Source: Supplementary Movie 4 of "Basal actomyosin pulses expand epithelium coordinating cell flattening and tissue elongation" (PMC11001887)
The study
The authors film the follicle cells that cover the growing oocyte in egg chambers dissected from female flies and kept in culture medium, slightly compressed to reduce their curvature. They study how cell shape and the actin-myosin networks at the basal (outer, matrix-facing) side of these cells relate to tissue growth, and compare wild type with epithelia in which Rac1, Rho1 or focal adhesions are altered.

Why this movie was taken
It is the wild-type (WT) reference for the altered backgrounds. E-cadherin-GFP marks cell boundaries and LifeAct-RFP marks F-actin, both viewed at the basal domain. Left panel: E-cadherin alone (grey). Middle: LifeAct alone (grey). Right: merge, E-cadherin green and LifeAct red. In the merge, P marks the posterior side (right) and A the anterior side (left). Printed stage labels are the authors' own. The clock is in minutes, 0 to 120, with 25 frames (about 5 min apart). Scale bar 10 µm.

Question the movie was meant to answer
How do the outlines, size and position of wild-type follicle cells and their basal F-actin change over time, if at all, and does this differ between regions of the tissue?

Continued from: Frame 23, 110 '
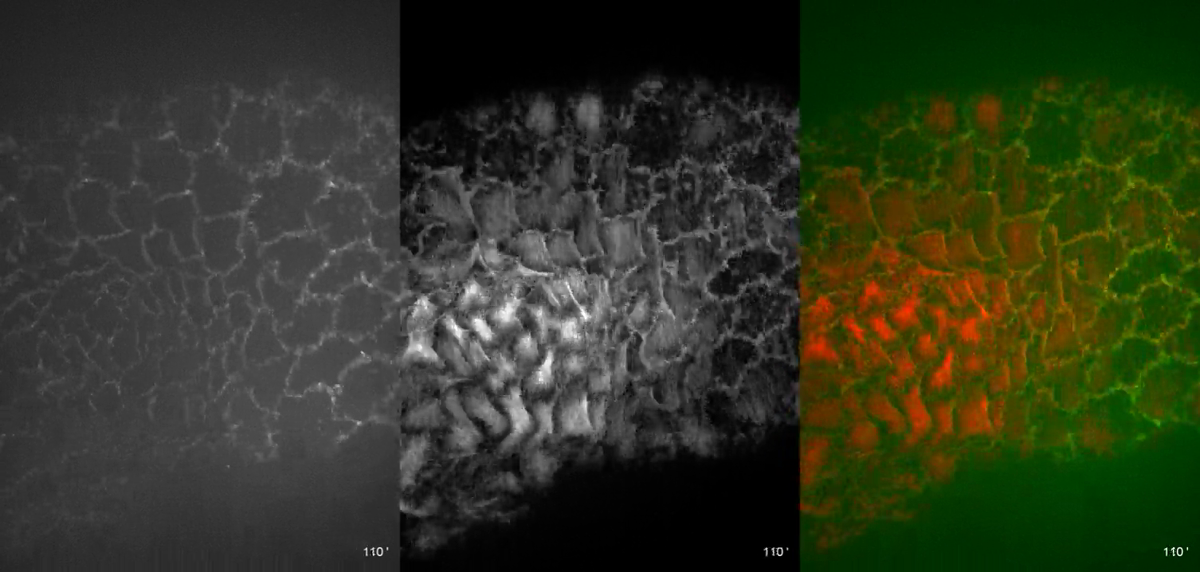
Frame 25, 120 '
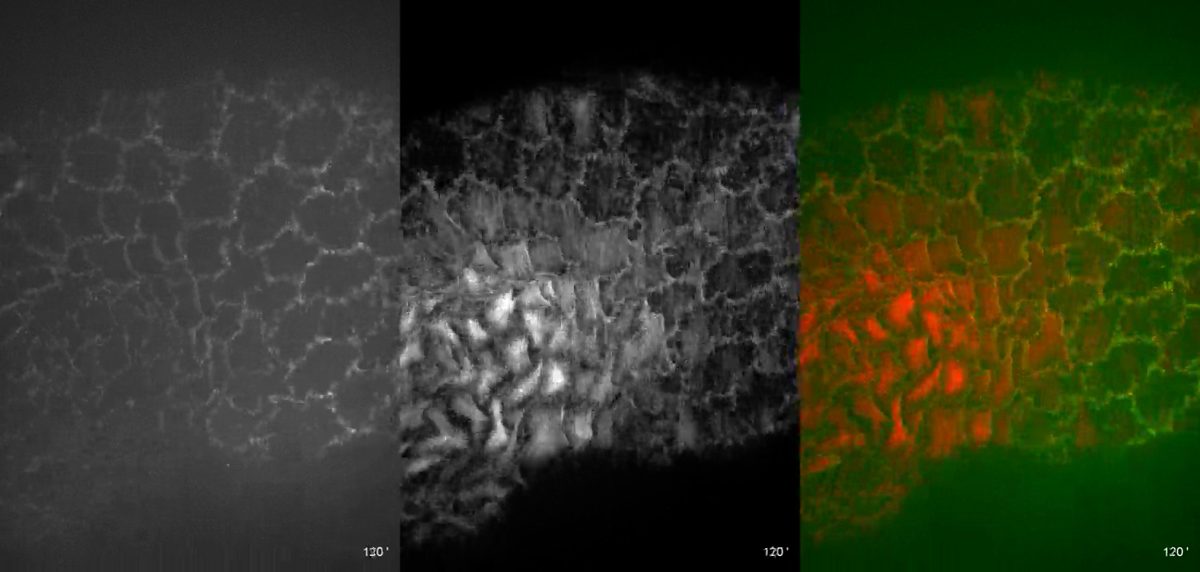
The epithelium ends the movie with wide cells reaching the central island's posterior edge and the whole sheet still moving anteriorly. Over the last 20 minutes island cells have travelled about 5–8 µm and margin rows about 8–12 µm; the islands' rows are thus clearly, not slightly, displaced. Because regions move at different speeds, growth and pushing from behind probably contribute more than drift. Broad outlines with weak bundles now occupy much of the area behind the island, and the tall, narrow strip still visible at 115' is no longer distinct. Yet a file of narrow cells still separates the island from the widest cells, so crowding at this border persists.

Inside the island, F-actin masses stand further apart and keep changing: one near the posterior edge brightens sharply by 120' while its neighbour becomes a slanted streak. In the row toward the opposite margin, one block narrows to an hourglass as a broad block near its posterior end dims, so that cell's high F-actin was a temporary state. The two F-actin-rich cells at the leading margin also fade.

Wild-type basal order is therefore dynamic and regional: shrinkage and ruffling, then enlargement from the posterior with weaker bundles and anterior movement, overlie asynchronous contraction-like cycles. Whether tension loss or stretching comes first remains unresolved without a myosin marker.

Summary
Follicle cells share tension through cadherin junctions. In earlier work, their matrix-anchored actomyosin bundles act as a corset that constrains oocyte widening. Here, that corset is reorganised as the cells first shrink basally and then, in part of the sheet, enlarge. At 0', dense, parallel bundles run roughly perpendicular to the A–P axis. From 5' to 45' ("ruffling"), bundles gather into uneven tufts, borders crumple, and posterior outlines fall from about 105 to about 60–80 µm². A few posterior cells begin to open at 45'; by 60' posterior cells are unfolding and pushing anteriorly, and by 75–80' their outlines reach about 120 µm². Cells just ahead are narrowed into strips, and central cells stay near 60–80 µm². From about 65' the whole sheet moves anteriorly at unequal speeds, with cells at one lateral margin sliding past the central island at 80–100'. Relative to the centre, posterior LifeAct falls from 0.86 to under half by 75–90' and then levels off; many wide cells show it mainly at scalloped borders. Island cells brighten, dim and change shape out of step. Junctions largely keep the sheet continuous.

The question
Answered for this sample. Outlines go from regular (0') to crumpled and smaller (15–45'), then broad and rounded posteriorly (70–120') and along one lateral margin (clearly from about 95'), while central cells remain small. F-actin goes from even bundles to patchy masses, then to a bright island and weakly bundled surroundings. Position changes too: posterior cells start moving anteriorly from about 50', before most of the sheet, and later margin rows travel up to about 17 µm in 20 minutes against 4–7 µm in the island. These unequal speeds rule out simple drift as the whole cause. As a comparison, the authors' Rac1-inhibited movie shows neither the early posterior shrinkage to this extent nor early anterior movement, whereas their other wild-type movie shows posterior shrinkage, enlargement and anterior movement. Limits: areas are regional medians, brightness is comparable only within frames because display levels appear matched, and late images are soft.

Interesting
1. Posterior LifeAct weakens relative to the centre during ruffling (0.86 to 0.69 by 45'), before cells exceed their starting size; visible bundles mostly vanish only after enlargement. Relative weakening may permit spreading, and stretch may then thin the rest. Moderate confidence in the order, low in the cause. Test: image myosin and integrin in z-stacks, then inhibit or activate Rho1 optogenetically in single cells.

2. Posterior cells grow and move while the middle of the sheet is still nearly static, and intervening cells drop from about 80 to 55 µm² between 60' and 70'. This favours passive squeezing at the boundary over independent contraction. Moderate confidence. Test: ablate enlarging cells and see whether the strips reopen.

3. The island need not be pulling. Its cells are no smaller than during ruffling, and in the authors' dorsal-view wild-type movie the middle cells also fail to enlarge yet carry weaker myosin signal than the enlarging cells beside them. It may be tissue excluded from the wave by dorsoventral fate, though curvature and compression could contribute. Low to moderate confidence. Test: image uncompressed egg chambers with fate markers in known orientations, and measure recoil after laser cuts.

